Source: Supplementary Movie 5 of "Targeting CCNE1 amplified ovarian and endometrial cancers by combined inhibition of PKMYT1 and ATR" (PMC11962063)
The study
The authors test inhibitors of two cell-cycle checkpoint kinases, PKMYT1 (inhibitor RP-6306, lunresertib) and ATR (inhibitor RP-3500, camonsertib), alone and together, in cells with normal or high levels of cyclin E1 (gene CCNE1). PKMYT1 places an inhibitory phosphate on CDK1.

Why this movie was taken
It is the RP-6306-alone condition (125 nM) in a set of live-imaging movies that also covers RP-3500 alone, the combination, and cells without CCNE1 overexpression. The cells are FT282-hTERT TP53 R175H, immortalised human fallopian tube cells, overexpressing CCNE1. They express a PCNA chromobody fused to TagRFP, shown in greyscale; the authors use PCNA puncta in the nucleus as a marker of active DNA replication (S-phase). Single panel, confocal, 20x objective, one z-plane, one image every 10 min for 47 h as stated. No clock or scale bar is visible in the two frames seen; the file contains repeated frames, so time per video frame is uncertain.

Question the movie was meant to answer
Under the PKMYT1 inhibitor alone, how does the PCNA signal in individual nuclei change over time, and when, relative to that signal, does nuclear envelope breakdown occur, if at all?

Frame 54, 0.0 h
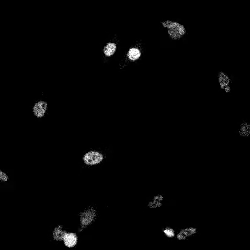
These fallopian tube cells carry a chromobody that binds PCNA, the sliding clamp that holds DNA polymerases on the template. As replication factories assemble, PCNA gathers into puncta, fine in early S-phase and coarser later, and in G2 the signal evens out. At mitotic entry the nuclear envelope breaks down and nuclear chromobody spills into the cytoplasm. Normally WEE1 and PKMYT1 hold cyclin-bound CDK1 inactive by phosphorylation until replication is finished; PKMYT1, anchored on ER and Golgi membranes, mainly adds the T14 phosphate. Excess cyclin E1 drives CDK2, pushing cells into S-phase early and stressing their forks. The experiment asks whether removing PKMYT1's brake alone lets CDK1 break down the envelope while puncta persist; WEE1 and ATR signalling could still restrain it.

The 0.0 h label falls about seven hours into the recording. Its distinct images, one per 10 min, show that a label hour is only about 42 min; below, clock times are labels and durations are real. The mid-field cell and its left-hand neighbour are sisters about 5.5 h old, and the upper pair are sisters too. Both divisions took about half an hour, so mitosis was normal early on. Now about a dozen cells are in view, nearly all with chromobody confined to a bounded nucleus. The mid-field nucleus is mottled, with dark gaps that are probably nucleoli; S-phase is possible but unproven. Brightness probably reflects expression and focal height as much as cycle stage. Several nuclei are lobed, perhaps from earlier faulty divisions. The small, intense nuclei could be rounded or dying cells.

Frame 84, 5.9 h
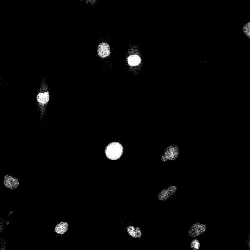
The mid-field cell has entered mitosis. Its mottled oval nucleus brightened over more than three hours while faint chromobody appeared in the cytoplasm. It was still bounded at 5.3 h, and one 10-min image later the cell was a smooth, round disc with no separate nucleus. Envelope breakdown during rounding would mix the pools, and the thicker cell would put more signal in the plane. Saturation hides any condensed chromosomes. The mottling lasted into the final image before breakdown, leaving no obvious even-signal G2, but its contrast was weak in so bright a nucleus, so nucleoli or noise could mimic replication foci and entry from S-phase is unproven. Entry comes only about nine and a half hours after the division that made this cell, a short cycle that fits excess cyclin E1.

The left-hand neighbour, its sister, changed as abruptly: its nucleus became compact and bright, with chromobody in two tapering arms, perhaps as the cell retracts to round up. Its nuclear edge remains distinct, so breakdown is uncertain. Most other cells retain bounded nuclei, so PKMYT1 inhibition has not forced synchronous entry; WEE1 may still restrain CDK1. The intense round cell near the lower edge dimmed within an hour, favouring mitotic exit over death.

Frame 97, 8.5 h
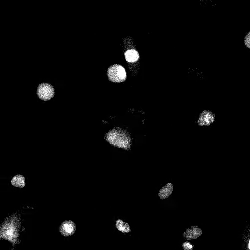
Cells are now entering mitosis one by one, and in the left-hand neighbour the order is clear. It had retracted its arms and rounded while its bright nucleus was still bounded to one side, then within 10 min the chromobody filled the whole cell evenly. That is envelope breakdown, presumably driven by active CDK1, and it resolves the earlier doubt. This cell has stayed round for about an hour and a half without dividing. Its mother divided within half an hour, so mitosis here is slow or stalled.

The left cell of the upper pair has now rounded too, its signal still concentrated on one side, so it is at or just before breakdown; its sister keeps a bright, bounded nucleus. The lower-left cell, still mottled one image earlier, now has a bright centre and dimmer rim and may be following.

The mid-field cell also stayed round for about an hour and a half, then lengthened, flattened and dimmed. Respreading favours mitosis over death, but there are no distinct daughters or re-formed nucleus, so division, slippage and death remain possible. Nuclear grain still hides whether replication foci persisted at entry.

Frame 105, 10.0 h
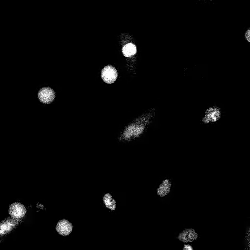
Two more cells have lost their nuclear barrier and a third is close behind, so mitotic entry under PKMYT1 inhibition remains staggered. In the left cell of the upper pair, the chromobody went from one-sided to filling the whole round cell within one 10-min image. The lower-left cell's bright centre also blended into its rim, confirming its suspected envelope breakdown.

The far-left cell is the most informative. Its lobed nucleus was still mottled at 9.4 h; by the next image the cell had rounded around a bright core, which has now nearly evened out. That leaves little time for a normal G2 if the mottling is replication foci. However, its contrast was barely above the grain of fully mixed mitotic cells, and nucleoli could look similar, so entry from S-phase is only possible.

The left-hand neighbour has now stayed round for about two and a half hours, strengthening the case for mitotic delay, perhaps from spindle-checkpoint activity on damaged or under-replicated chromosomes. The mid-field cell keeps elongating, with a brighter centre but no sharp nucleus or separate daughters, so its fate is unresolved.

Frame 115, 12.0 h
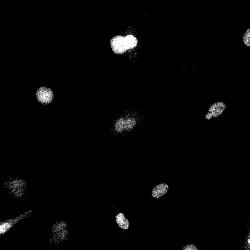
Mitotic cells are now leaving the rounded state, but without visible division. Both round cells at lower left flattened and dimmed. The far-left one did so by about 11.2 h, only an hour or so after rounding; the other, after elongating, by 12.0 h, about two hours after its breakdown. Their chromobody stays diffuse with no sharp nucleus or paired daughters, so slippage, failed cytokinesis or death are all possible, and an out-of-plane daughter could be missed.

The mid-field cell is further along. Its cytoplasmic signal faded as chromobody concentrated in a two-lobed body, probably because envelopes re-formed and resumed import. This favours mitotic exit over death; the lobes could be one misshapen nucleus or two touching nuclei.

The isolated round cell on the left remains round, still consistent with mitotic delay. So does the left cell of the upper pair, which has drifted against its sister. That pair is contact, not cytokinesis: the sister keeps a compact nucleus between tails of spread cytoplasm and is still in interphase.

In the lobed nucleus on the right, coarse patches gave way to finer, more even signal after 11.0 h while the envelope stayed intact, its contrast falling by about half. This could be late replication finishing before G2, although a focus shift could mimic it.

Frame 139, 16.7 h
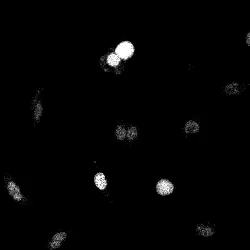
Mitotic entries now have different outcomes, and one cell clearly divides. The right-hand lobed cell leaked chromobody into its cytoplasm at 13.6 h, was round and evenly filled by 13.8 h, had cleaved into two touching daughters by 14.7 h and became two separate cells by 15.9 h. Cleavage took about 40 min. Its signal had evened out about an hour and a half before breakdown, approaching the roughly two-hour G2 of HeLa cells with a PCNA chromobody [PMC3447815]; PKMYT1 inhibition does not block a normal mitosis.

In the upper pair, the second cell has entered mitosis too: its cytoplasmic tails vanished at about 14.2 h, and two round bodies emerged, one saturated and one dimmer. They overlapped beforehand, so which is which is uncertain. The dimmer one then shrank to a bright core among dim blebs, which could be death or mitotic exit.

The isolated left cell stayed round for about five hours, then flattened and dimmed without visible division, suggesting slippage or death. Both lower-left cells have re-formed, lobed nuclei, favouring survival. The mid-field nuclei remain paired, so binucleation from failed cytokinesis is likely.

The lower-right-of-centre cell was still coarsely mottled at 15.5 h, rounded around a bright core by the next image, and now fills evenly. Entry from S-phase is again possible, not proven.

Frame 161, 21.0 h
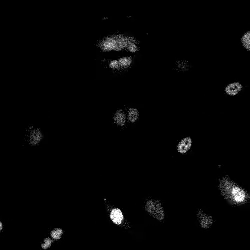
The upper bright cell leaves mitosis after a long arrest. It was smooth until 18.9 h, blebbed by 19.7 h and flattened by 20.3 h. If it is the cell that rounded at 8.5 h, it spent about seven and a half hours in mitosis; if the two sisters swapped while overlapping, it spent just under four. The chromobody stays mostly diffuse in an elongated cell with one small bright body at its side, so slippage or failed cytokinesis is likelier than immediate death, but its fate is open.

Its blebbing partner spread and concentrated chromobody in a two-lobed body, so that blebbing was more likely mitotic exit than death.

The lower-right-of-centre cell flattened by 17.5 h, about an hour after it rounded, and now has only a dim, lobed nuclear region and no separate daughters. Mitosis can therefore fail without a long arrest. The isolated left cell regained an oval nucleus, favouring slippage.

The two right-hand nuclei, daughters of the earlier division, sharpened and brightened, consistent with renewed import. Their dark gaps are probably nucleoli, so S-phase is not established. The lower-centre nucleus remains bounded and brighter, but saturation hides any replication foci.

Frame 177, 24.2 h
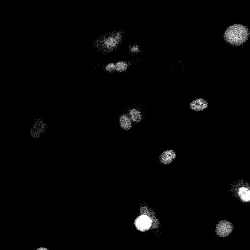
Mitotic entry continues asynchronously. The bright lower-centre cell kept its nuclear boundary until 21.4 h; by the next image chromobody filled its lens-shaped cytoplasm, and it was fully round only by 22.2 h, so envelope breakdown came before rounding was complete. It has stayed round for about an hour and a half. Saturation beforehand hid any foci, so its cycle stage at entry is unknown. The dim, lobed lower-right cell still had distinct lobes at 23.4 h, rounded around a one-sided bright core at 23.6 h and was even by 23.8 h, also marking breakdown. The large round cell at upper right is probably mitotic, but its entry was hidden by the field edge.

The upper cell's diffuse chromobody faded as it gathered into a blurred main nucleus, while a small body separated at its side. This favours mitotic exit; the small body could be a micronucleus, an unequal daughter or a pinched-off fragment.

In the two right-hand daughters, large nucleolar gaps gave way to finer speckling, the lower one first. Both nuclei stay bounded, so this may be S-phase onset about six hours after division, although nuclear rotation, focus and noise could mimic it.

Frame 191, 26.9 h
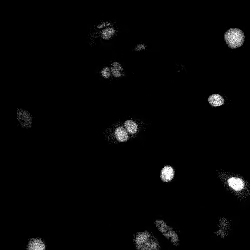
Two more cells leave mitosis without a visible division. The lower-centre cell stayed round until 25.6 h, under three hours after envelope breakdown, then spread and dimmed within about 20 min. Its chromobody is now patchy, so nuclei may be re-forming. The elongated nucleus beside it belongs to a neighbour already present, not a daughter. The lower-right cell flattened between 25.6 and 26.2 h, about an hour and a half after breakdown, leaving dim patches; slippage, failed cytokinesis or death remains possible. The upper-right cell is still round, consistent with mitotic delay.

The right-hand daughters kept bounded, speckled nuclei until about 26.7 h. That persistence makes S-phase likelier than a passing rotation, though noise still limits the reading. At 26.9 h the lower one is abruptly a brighter, compact disc with no visible cytoplasm around it. The cell is probably starting to round for mitosis; whether the nucleus is still bounded inside it or chromobody already fills it cannot be told yet. Its sister also brightened and evened out.

In the mid-field cell, both nuclei brightened together with faint cytoplasmic signal, as expected if they share one cytoplasm; envelope breakdown is not evident.

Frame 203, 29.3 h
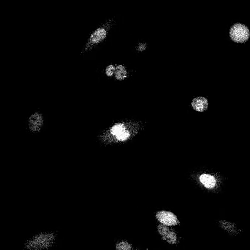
The lower right-hand daughter is in mitosis but does not divide. Its compact disc grew into a larger, round, evenly filled body by 27.3-27.7 h, marking envelope breakdown, which then elongated from 27.9 h and is now spindle-shaped with no distinct nucleus or partner. Its chromobody stays bright and evenly spread, so the elongation need not mean mitotic exit. It enters about nine hours after its birth. Its speckling had lasted until about 26.7 h, leaving little time for G2, so entry from S-phase is plausible but unproven. Its sister stays bounded and has become more coarsely mottled, possibly reflecting later S-phase.

The mid-field cell is probably nearing a second mitosis. Its two nuclei brightened, drew together and now overlap inside faint tapering cytoplasm, supporting binucleation. Their outer edge holds, and saturation hides any foci. The bright right-hand nucleus also remains bounded.

The lower-left edge cell flattened and dimmed by 28.1 h without visible division, while the upper-right cell has now been round for at least three and a half hours. The upper cell now shows one oval, mottled nucleus, with its small separate body still lying apart beside it.

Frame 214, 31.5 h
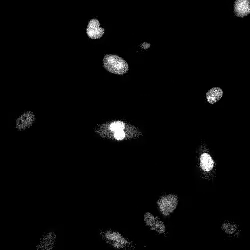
Two cells that earlier left mitosis without visible division are entering it again, so failed division does not stop them cycling. The upper cell had a coarsely mottled, bounded nucleus in spread cytoplasm at 29.5 h, and within one 10-min image it rounded with chromobody throughout. Its outline keeps changing, with deep indentations, perhaps through cortical contractions or failed furrows. Its small neighbouring body kept its signal throughout, so it does not share that mitotic cytoplasm and is probably a pinched-off fragment.

The partner kept two lobes until 31.1 h; by 31.5 h chromobody fills one larger oval, indicating envelope breakdown. Its mottling had weakened about an hour earlier as the nucleus brightened, so a short, even-signal G2 is possible. Roughly 7 and 10 h separate their mitoses, short enough to fit cyclin E1-driven cycling with PKMYT1's brake removed; CCNE1-high FT282 cells given this inhibitor are known to toggle between mitosis and interphase [PMC9046089].

The spindle-shaped cell rounded again, then spread and dimmed from 31.1 h without visible division, about three hours after entry. The mid-field nuclei remain bounded, so their predicted mitosis has not begun. The upper-right cell has now been round for over five hours.

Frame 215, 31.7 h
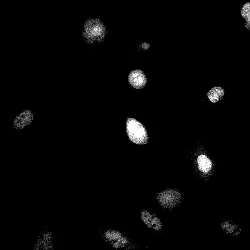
The mid-field cell has now entered its predicted second mitosis, and its two nuclei appear to give up their barriers together. At 31.5 h both were distinct inside long, dim cytoplasmic arms. One 10-min image later the arms have retracted and intense chromobody fills one compact, pointed oval. Simultaneous loss fits two nuclei sharing one cytoplasm and one pool of active CDK1, which strengthens the case for binucleation. The signal is dimmer at one end, so mixing may be incomplete, and saturation hid any replication foci beforehand, leaving the cycle stage at entry unknown.

The upper cell's partner has contracted from an oval to a compact sphere, so rounding follows the envelope breakdown reported earlier. The upper cell abruptly lost its sharp outline and is a dim disc around a brighter core, probably starting to leave mitosis. The upper-right cell has a bulge after more than five hours round, which could be cortical blebbing or the start of exit. The former spindle-shaped cell keeps spreading and dimming without visible daughters. The mottled right-hand nucleus stays bounded.

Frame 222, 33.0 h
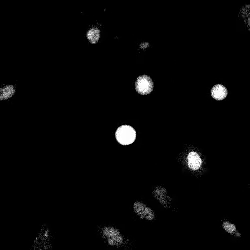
The right-hand sister now gives the clearest case yet for entry straight from S-phase. Its bounded nucleus was still coarsely mottled at 32.1 h; in the next image the cell was rounding with chromobody bright to one side, and by 32.6-32.8 h it was an almost evenly filled sphere, marking envelope breakdown. An even-signal G2 could have lasted only about 10 min. The speckling began around 24 h, some six hours of real time earlier, and coarsened, as replication foci do; its contrast stayed above that of even nuclei of similar brightness, although nucleoli remain an alternative. This comes about twelve and a half hours after its birth.

The mid-field cell rounded into a uniform sphere by 32.6 h, confirming its second mitosis. The upper cell's partner also stays round.

The upper cell lost its broad, dim signal by 31.9 h, leaving a core among faint specks that settled into one oval body. That probably reflects nuclear reassembly without division after under an hour and a half, though death is possible. The upper-right cell finally flattens and dims after nearly six hours round, its fate hidden by the field edge. The bright right-hand nucleus stays bounded.

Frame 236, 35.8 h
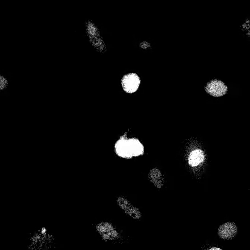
Three cells attempt to leave mitosis, again without clearly producing daughters. The mid-field cell, in its second mitosis, stayed a uniform sphere until about 35.2 h, two and a half hours after breakdown, then became two ragged, unequal masses by 35.4 h. By 35.8 h these form one broad, two-lobed body with a small protrusion. A furrow that started and then regressed, violent cortical blebbing or early death could all look like this, and saturation hides any boundary between the lobes.

The dim lower-right cell lost its nuclear barrier again at 33.2 h, about five hours after its first failed mitosis. At 35.0 h it briefly showed three lobes, then fused back into one oval, as a multipolar furrow that regressed would, although blebbing could mimic it.

The right-hand sister, the best candidate for entry from S-phase, stayed round for about an hour and a half. It became lobed by 34.6 h and is now a broader, dimmer, finely grained oval, suggesting exit as a single cell.

The upper cell's oval body lengthened and became a mottled, possibly lobed nucleus, but has lost almost half its signal since 34.2 h, so its survival is uncertain. Its partner stays round after about three hours. The bright right-hand nucleus remains bounded.

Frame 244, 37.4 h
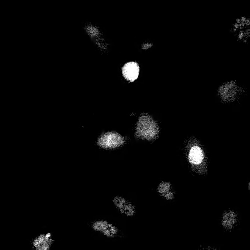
The mid-field cell pulls apart in its second mitosis. Its two-lobed body lengthened into a bar by 36.4 h, narrowed at the middle by 36.6 h, and was two separate bodies by 36.8 h that then moved apart, under four hours after envelope breakdown. A probably binucleate cell can thus still cleave under PKMYT1 inhibition, although chromosome partitioning is invisible here and a thin bridge could remain. Chromobody still fills much of each body. The left one has become more compact and brighter at its centre, perhaps as its nucleus re-forms and resumes import, while its sister stays diffuse.

The right-hand sister, the best candidate for entry from S-phase, keeps spreading and dimming without a sharp nucleus or visible partner, so its fate is open. The lower-right cell has flattened as one dim mass, so its three-lobed stage gave no daughters. The former spindle-shaped daughter has re-formed one two-lobed nucleus, showing that it survived failed division.

The upper cell's partner remains round after about four hours, while the upper cell keeps fading. The coarse patches in the upper-right edge cell could be replication foci or fragmented nuclei after its long mitosis. The bright right-hand nucleus remains bounded.

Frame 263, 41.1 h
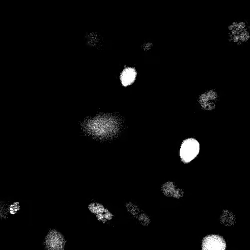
The mid-field separation appears to be failing. Its two daughters stayed separate and diffuse until 39.1 h, touched by 39.9 h, and by 40.5 h chromobody formed one broad, continuous body. Daughters still joined by an unsevered bridge probably fell back together, although overlap could hide a boundary. Neither formed a sharp nucleus.

The bright right-hand nucleus finally gives up its barrier: still bounded within dim cytoplasm at 40.9 h, it is replaced 10 min later by an evenly filled, compact cell. Near-saturation still hides its cycle stage.

The lower-left edge cell was patchily mottled at 37.4 h, had chromobody throughout a spindle-shaped body by 37.8 h, rounded only by 38.5 h, and was dimming without visible daughters by 40.5 h. Breakdown before rounding, within about 20 min of mottling, makes entry from S-phase possible.

The right-hand sister regains a bounded, lobed nucleus without a visible partner, favouring survival after failed division. Clustered lobes in the upper-right cell now favour nuclear fragmentation. At the left edge, an intense round cell gave way within one image to a granular cluster, which could be death or exit with shattered nuclei. The upper cell has lost over nine-tenths of its signal since 34.2 h, probably dying or leaving focus. Its partner, almost seven hours after breakdown, is becoming pointed and may be dying.

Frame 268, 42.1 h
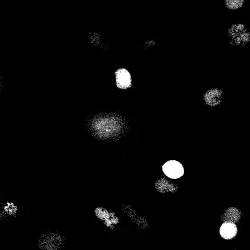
Mitotic entry is still staggered, and the dim lower-right cell now enters mitosis for the third time. Its nucleus was still mottled at 41.7 h; one 10-min image later the chromobody forms a brighter, smoother round body, as expected if the cell rounds and its envelope breaks down. It had spent only about five and then four hours in interphase between failed mitoses, so it is toggling in and out of mitosis, as reported for CCNE1-high FT282 cells under this inhibitor [PMC9046089]. The mottling was faint enough to be noise or nucleoli, and the intense round cell now touching it may add signal, so entry from S-phase is only possible. That neighbour is probably mitotic too, its entry hidden by the field edge.

The bright right-hand cell has plumped into a smooth, uniformly filled oval, supporting its recent breakdown. The upper cell's partner, about seven and a half hours into mitosis, is blunt-ended and intact; prolonged arrest fits, but a shrunken, dying cell is not excluded.

The lower-left edge cell keeps spreading and dimming without visible daughters. The mid-field cell remains one diffuse body with no sharp nucleus, favouring failed division, though death is possible.

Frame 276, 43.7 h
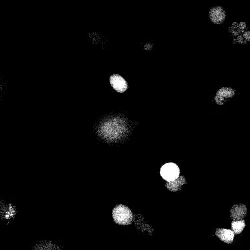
The lower-centre cell gives up its nuclear barrier before it rounds. This is the cell that left its first mitosis at 25.8 h without dividing, and it re-enters about twelve hours later with a cluster of nuclear lobes. These were mottled and sharply bounded at 42.3 h. By 42.7 h chromobody had spilled through the spindle-shaped cytoplasm around a patchy bright core; it was nearly even by 43.3 h, and the cell rounded only by 43.5 h. An even-signal G2 therefore had at most about 20 min, which would fit entry from S-phase with CDK1 active early, although the gaps between lobes, folds or nucleoli could also produce the mottling.

The intense lower-right cell cleaved between 42.9 and 43.3 h into two bright bodies. This is probably a real division, but they still touch, and the mid-field daughters fell back together.

The bright right-hand cell is now a sphere, consistent with continuing mitosis. The upper cell's partner stays compact almost nine hours after breakdown, slightly dimmer. The upper-right lobes now look like separate small nuclei, strengthening the case for fragmentation. The mid-field cell remains diffuse.

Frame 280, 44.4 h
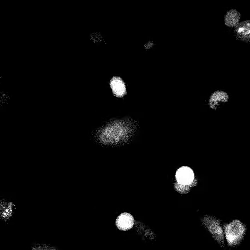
The intense lower-right cell completes a convincing separation. Its left daughter began dimming and spreading by 43.9 h, and by 44.4 h it is a spindle-shaped cell with a dark gap between it and its sister. Its chromobody is still diffuse, so no re-formed nucleus is evident, and the mid-field case shows that separation can reverse. The right daughter now overlaps the dim lower-right cell, whose suspected mitosis is hard to follow.

The upper-right cell is probably entering mitosis again, about eight hours after its last exit. Its cluster of small nuclei persisted until 43.9 h; at 44.4 h it is a rounded, dim body around intense, irregular patches. Fragmented nuclei losing their barriers unevenly would look like this, but collapse during cell death is also possible.

The lower-centre cell has contracted into a smaller, brighter sphere, completing its rounding. The upper cell's partner remains compact about nine hours after breakdown. The bright right-hand cell stays round, and the mid-field cell stays diffuse.

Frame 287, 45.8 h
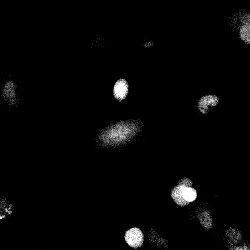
The bright right-hand cell leaves its rounded state abnormally, under three hours after envelope breakdown. It stayed a sphere until 44.8 h, became lopsided by 45.0 h, and by 45.6 h a smaller intense body sat between two dimmer lobes, which have since pressed back against it. Unequal or multipolar cleavage, violent blebbing and early death all fit. The dim two-lobed nucleus of a neighbour lay beneath it beforehand and may be one or both lobes, so daughters cannot be counted.

In the lower-right division, the left daughter's diffuse chromobody gathered into a bounded oval by 45.4-45.8 h, suggesting a re-formed, importing nucleus and supporting true division. Its sister is leaving the field.

The upper-right edge cell's intense patches evened out within 10 min and it remains round, favouring envelope breakdown over the collapse I considered. The round cell beside it spread and dimmed without visible daughters.

The upper cell's partner remains compact about ten hours after breakdown, and the lower-centre cell is still round at about two hours. The mid-field cell still lacks a sharp nucleus.

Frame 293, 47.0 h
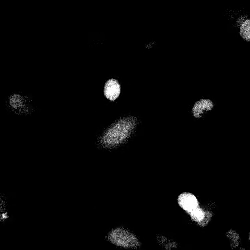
The bright right-hand cell is still trying to partition itself, about four hours after envelope breakdown. Its dim lobes merged back by 46.2 h, giving one smooth oval at 46.4 h; it then stretched by 46.8 h and now narrows into a larger and a smaller body. Regressed furrows followed by a new, unequal one would fit, as would bleb retraction and renewed blebbing; neither daughters nor severing is established. The retained, intense chromobody argues against lysis, and my earlier early-death option is weaker.

The lower-centre cell, a candidate for entry from S-phase, left its rounded state a little over two hours after breakdown. It spread and dimmed within about 20 min without visible daughters, and its diffuse chromobody shows no re-formed nucleus, so slippage, failed cytokinesis or death remains possible after this second mitosis.

The upper cell's partner stays compact about eleven hours after breakdown, arrested or dead. The upper cell itself has faded almost to nothing, favouring death, loss of the reporter or drift out of focus. The right-hand sister keeps a bounded, indented nucleus. The mid-field cell still lacks a sharp nucleus. Entry and fate thus remain heterogeneous under PKMYT1 inhibition alone.

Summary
PKMYT1 and WEE1 normally hold CDK1 inactive until replication ends, while excess cyclin E1 pushes cells into S-phase early. With PKMYT1 inhibited, these fallopian tube cells kept cycling and entered mitosis one at a time, from about 5.5 h to the end. Clock times are labels; at one distinct image per 10 min a label hour lasts about 42 min, so the 47 labelled hours are about 33 real ones, and durations here are real. At each clear entry, nuclear chromobody spread through the whole cell as the envelope broke down. Other cells kept bounded nuclei for many hours, so remaining control, probably by WEE1, still restrains CDK1.

Time in mitosis varied widely: about an hour in the lower-right-of-centre cell, five in the isolated left cell, almost six in the upper-right cell, and eleven so far in the upper cell's partner. Two divisions just before the labelled start took about half an hour, as did several in the untreated cells without CCNE1 overexpression (0.3-0.9 h). Two later divisions looked convincing (14.7 h and 43.3 h). The mid-field cell separated at 36.8 h but was one body again by 40.5 h. Most other exits gave no visible daughters, and several cells re-formed lobed, paired or fragmented nuclei, then entered mitosis again; the lower-right cell did so three times (23.6, 33.2 and 42.1 h). The upper cell faded almost completely after its second mitosis and may have died.

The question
The movie answers this partly. Envelope breakdown does occur, usually within one or two 10-min images. Relative to replication it varies. In the right-hand lobed cell, coarse signal evened out after 11.0 h, about an hour and a half before breakdown at 13.6-13.8 h and division, so it probably had a G2. In others, mottling lasted until 10-20 min before breakdown or rounding: most convincingly the right-hand sister (32.1-32.6 h) and the lower-right-of-centre cell (15.5-15.9 h), less so the upper cell (29.5-29.7 h), the lower-centre cell (42.3-42.7 h, lobed) and the far-left cell (9.4-10.0 h, contrast near noise). The upper cell's partner lost some mottling about an hour earlier. This suggests entry from S-phase; in earlier work most CCNE1-high FT282 cells given this inhibitor at 500 nM entered their first mitosis before replication finished, and many then toggled between mitosis and interphase [PMC9046089]. Here nucleoli, nuclear folds, noise and saturation prevent proof, and without untreated CCNE1-overexpressing cells the effect cannot be assigned to the inhibitor.

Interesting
First, chromobody filled the cytoplasm before rounding was complete in several cells: lower-centre (21.8 and 42.7 h), the partner (31.5 h), mid-field (31.7 h) and the lower-left edge cell (37.8 h), whereas the left-hand neighbour rounded first. Losing PKMYT1 might uncouple rounding from breakdown, but 10-min sampling or nuclear rupture could explain it. Confidence is low. Imaging lamin, a CDK1 activity sensor and cell outline together, with and without inhibitor, would test it.

Second, the mid-field cell's two nuclei lost their barriers within one 10-min image (31.5-31.7 h), after almost 14 h paired. Shared cytoplasmic CDK1 would explain this. Confidence is moderate; a membrane marker would confirm binucleation, and its daughters' later merging could be checked for chromatin bridges.

Third, mitoses often ended without division, followed by abnormal nuclei and re-entry after about 4-12 h, which could raise ploidy. Confidence is good for re-entry, low for slippage versus failed cytokinesis. Histone and tubulin markers would separate these, and an MPS1 inhibitor would test whether the spindle checkpoint sustains the delay.

